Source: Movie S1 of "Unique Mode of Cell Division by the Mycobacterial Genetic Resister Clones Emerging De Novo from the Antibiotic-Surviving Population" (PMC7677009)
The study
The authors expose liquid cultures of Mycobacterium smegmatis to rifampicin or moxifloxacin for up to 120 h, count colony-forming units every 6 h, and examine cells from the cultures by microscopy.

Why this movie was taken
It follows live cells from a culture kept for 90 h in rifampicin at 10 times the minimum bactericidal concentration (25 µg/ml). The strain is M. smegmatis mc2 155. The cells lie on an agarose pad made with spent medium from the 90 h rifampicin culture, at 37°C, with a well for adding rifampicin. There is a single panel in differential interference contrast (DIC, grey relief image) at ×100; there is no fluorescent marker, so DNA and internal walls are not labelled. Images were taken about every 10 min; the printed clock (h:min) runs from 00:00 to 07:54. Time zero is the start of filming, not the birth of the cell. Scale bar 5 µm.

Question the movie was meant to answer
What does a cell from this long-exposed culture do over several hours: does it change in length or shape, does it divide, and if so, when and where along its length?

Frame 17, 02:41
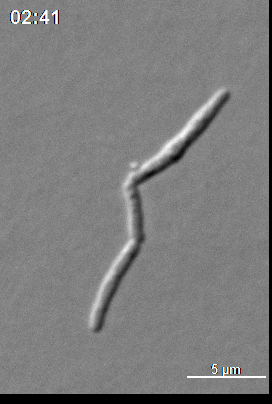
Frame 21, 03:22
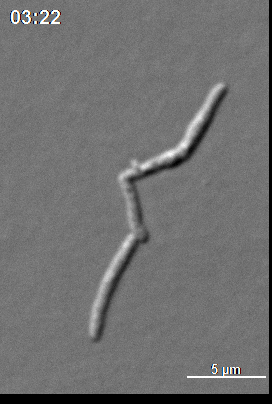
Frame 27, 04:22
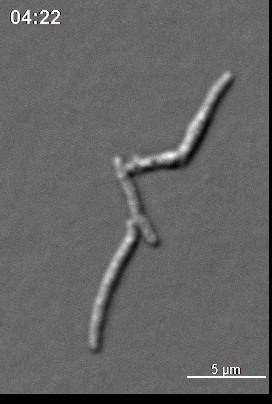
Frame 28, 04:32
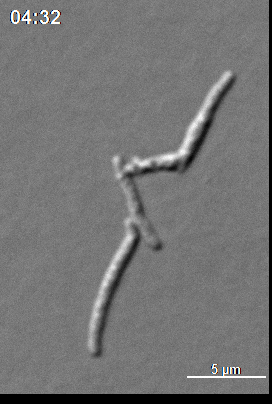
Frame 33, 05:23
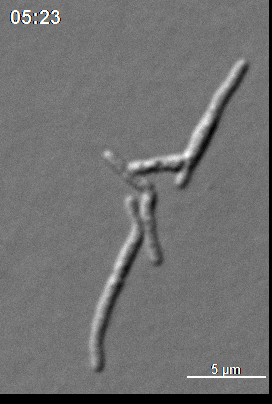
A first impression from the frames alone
Two brand-new poles of one daughter both grow within about an hour, and unequally. Frames: the middle cell has no pole older than the 02:31 folds. A tip emerges beside the far cell from about 03:22-03:32, and the opposite tip is clear by about 04:02. By 05:03 the tip past the far cell is about 3 µm beyond its contact and the other about 1.5 µm, while whole-cell length rises from roughly 4 to over 7 µm. The contact-to-contact stretch does not lengthen and may even shorten slightly, so some tip exposure could be sliding, but the whole-cell gain is real growth. Knowledge: new M. smegmatis poles usually lag well behind old poles before extending. Inference: the septa may have been finished long before the outer wall tore, so these poles were older than they look, and the two septa may differ in age. Alternatively, cells regrowing after long rifampicin exposure may have lost the usual old-pole dominance.

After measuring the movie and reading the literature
An inner cell grows from both new ends
When two long mycobacteria from rifampicin-exposed cultures broke into several cells, one inner cell in each, whose two ends were both newly made, grew outward at both ends and about doubled in length in under three hours, but four other inner cells did not do this and the claim that one end grew much faster than the other did not hold up.

What could not be tested comes first. No wall label, Wag31 marker, septum marker or untreated movie exists here, so neither cause nor any effect of rifampicin is shown. No internal landmark was stable enough to assign growth to each pole.

Mycobacteria usually extend more from an inherited pole, while the pole made at the last division lags. A filament that breaks at several septa leaves inner cells with two young ends. In S1 two folds at 02:31 enclose one of 3.8 µm. It reaches 8.0 µm by 05:13 and is two pieces of 3.8 and 4.8 µm at 05:23, in line with the authors' chart. The lower end is visible from 02:51-03:01, earlier than the first reader said; the upper is clear at 04:02. Growth is about 1 µm/h, then 2 µm/h. In S2 an inner cell grows from 5.15 to 9.83 µm, also at both ends.

This is not a rule: 2 of 6 inner cells did it. In S1 the bead-carrying cell stayed near 4 µm, as the authors report, and a third extends mainly at its older end. Two in the moxifloxacin movie gained only 0.70 and 0.36 µm.

The stated inequality is insecure. Past the crossings the ends are 3.4 and 1.8 µm, but the crossings approach each other by 1 µm; from the lower cell's bend they are 2.1 and 1.8 µm. In S2 they are 2.76 and 2.68 µm.

The first reader proposed septa older than the folds. The paper's TEM and AFM make this possible, though only about 13% of 96 h cells had a septum. Septum age alone does not explain S2, where the outer sister ends show no protrusion at 2 of 2 hinges while both inner ends reach about 2.7 µm. A missing old pole might contribute. But the matching contrast I first saw in S1 fails a check: from its bend, the sister end is already 1.33 µm long when it comes into view and 1.85 µm at 05:03. I have lowered that reading accordingly.

The paper plots this cell's length and division but, in what I opened, not its two ends. The nearest paper opened, PMC6978421, reports slow-then-fast new poles with early exceptions, and PMC3438161 reports unequal ends. What is left as new is two examples of inner cells with two young ends growing early. A wall pulse label with Wag31 in inner and outer cells, treated and untreated, would decide.

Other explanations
(a) Lack of an old pole frees growth material for both new ends: 0.25 as a contributor. For: S2 sister ends at 2 of 2 hinges show no protrusion while both inner ends reach about 2.7 µm; Wag31 moves from old to new poles. Against: S1 lower hinge undecided, because measured from the bend the sister end grew nearly as much; the bead-carrying inner cell of S1 stayed 3.8-4.3 µm; 2 S3 inner cells gained little. Not sufficient.
(b) Septa of different ages explain the inequality: 0.1. Both hinges appear in one 10 min interval, and the inequality itself is insecure.
(c) Sliding: rejected as the source of the length gain (3.8 to 8.0 µm); likely (0.6) for much of the inequality.
(d) Rifampicin regrowth abolished old-pole dominance: 0.1; not testable without an untreated movie.
(e) Sidewall expansion: 0.05; no wall label, but against known polar growth.
(f) The S2 sister ends grow but are held end-on: 0.2; the right outer cell did lengthen from 4.75 to 8.05 µm, and which end grew is not resolved.

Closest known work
Nearest: PMC6978421 (opened). M. smegmatis new poles grow slowly (about 0.15 µm/h) for 2.9 ± 0.8 h, then fast (about 0.61 µm/h), with early exceptions; Wag31 relocates from old to new poles. Same: slow then fast. Differs: cells with one old pole. Left as new: two inner cells with two septum-derived ends, the S1 one changing rate after about 1 h.
PMC3438161 (opened): unequal two-ended growth, fast:slow 2.39:1, so unequal ends are ordinary. Differs: ordinary cells.
PMC5430687 (opened): ami1 mutant chains form DivIVA-linked ectopic poles at septa. Differs: mutant, branching.
PMC9678360 (opened): loss of lamA shifts growth to the new pole. Differs: genetic.
PMC10913748 (opened): filaments in rifampicin; no pole growth in the passages read.
PMC11025332 (only the abstract passage read): daughters with only new poles in Bdellovibrio. Differs: organism.

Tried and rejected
Internal granules as landmarks for each pole: unstable. Sliding as sole cause: rejected by total length. Inequality as a repeatable trait: absent in S2. Onset at 03:22: too late. My own claim of an 80-90 min sister lag in S1: withdrawn, as it depends on the landmark. S1 third inner cell (its upper end made at the 06:03 fold): it extends at the older lower end with no clear upper protrusion by 07:54, counted as not two-ended; its ends differ in age and it was watched for only 111 min. S2 late frames have decoding damage and were not used.

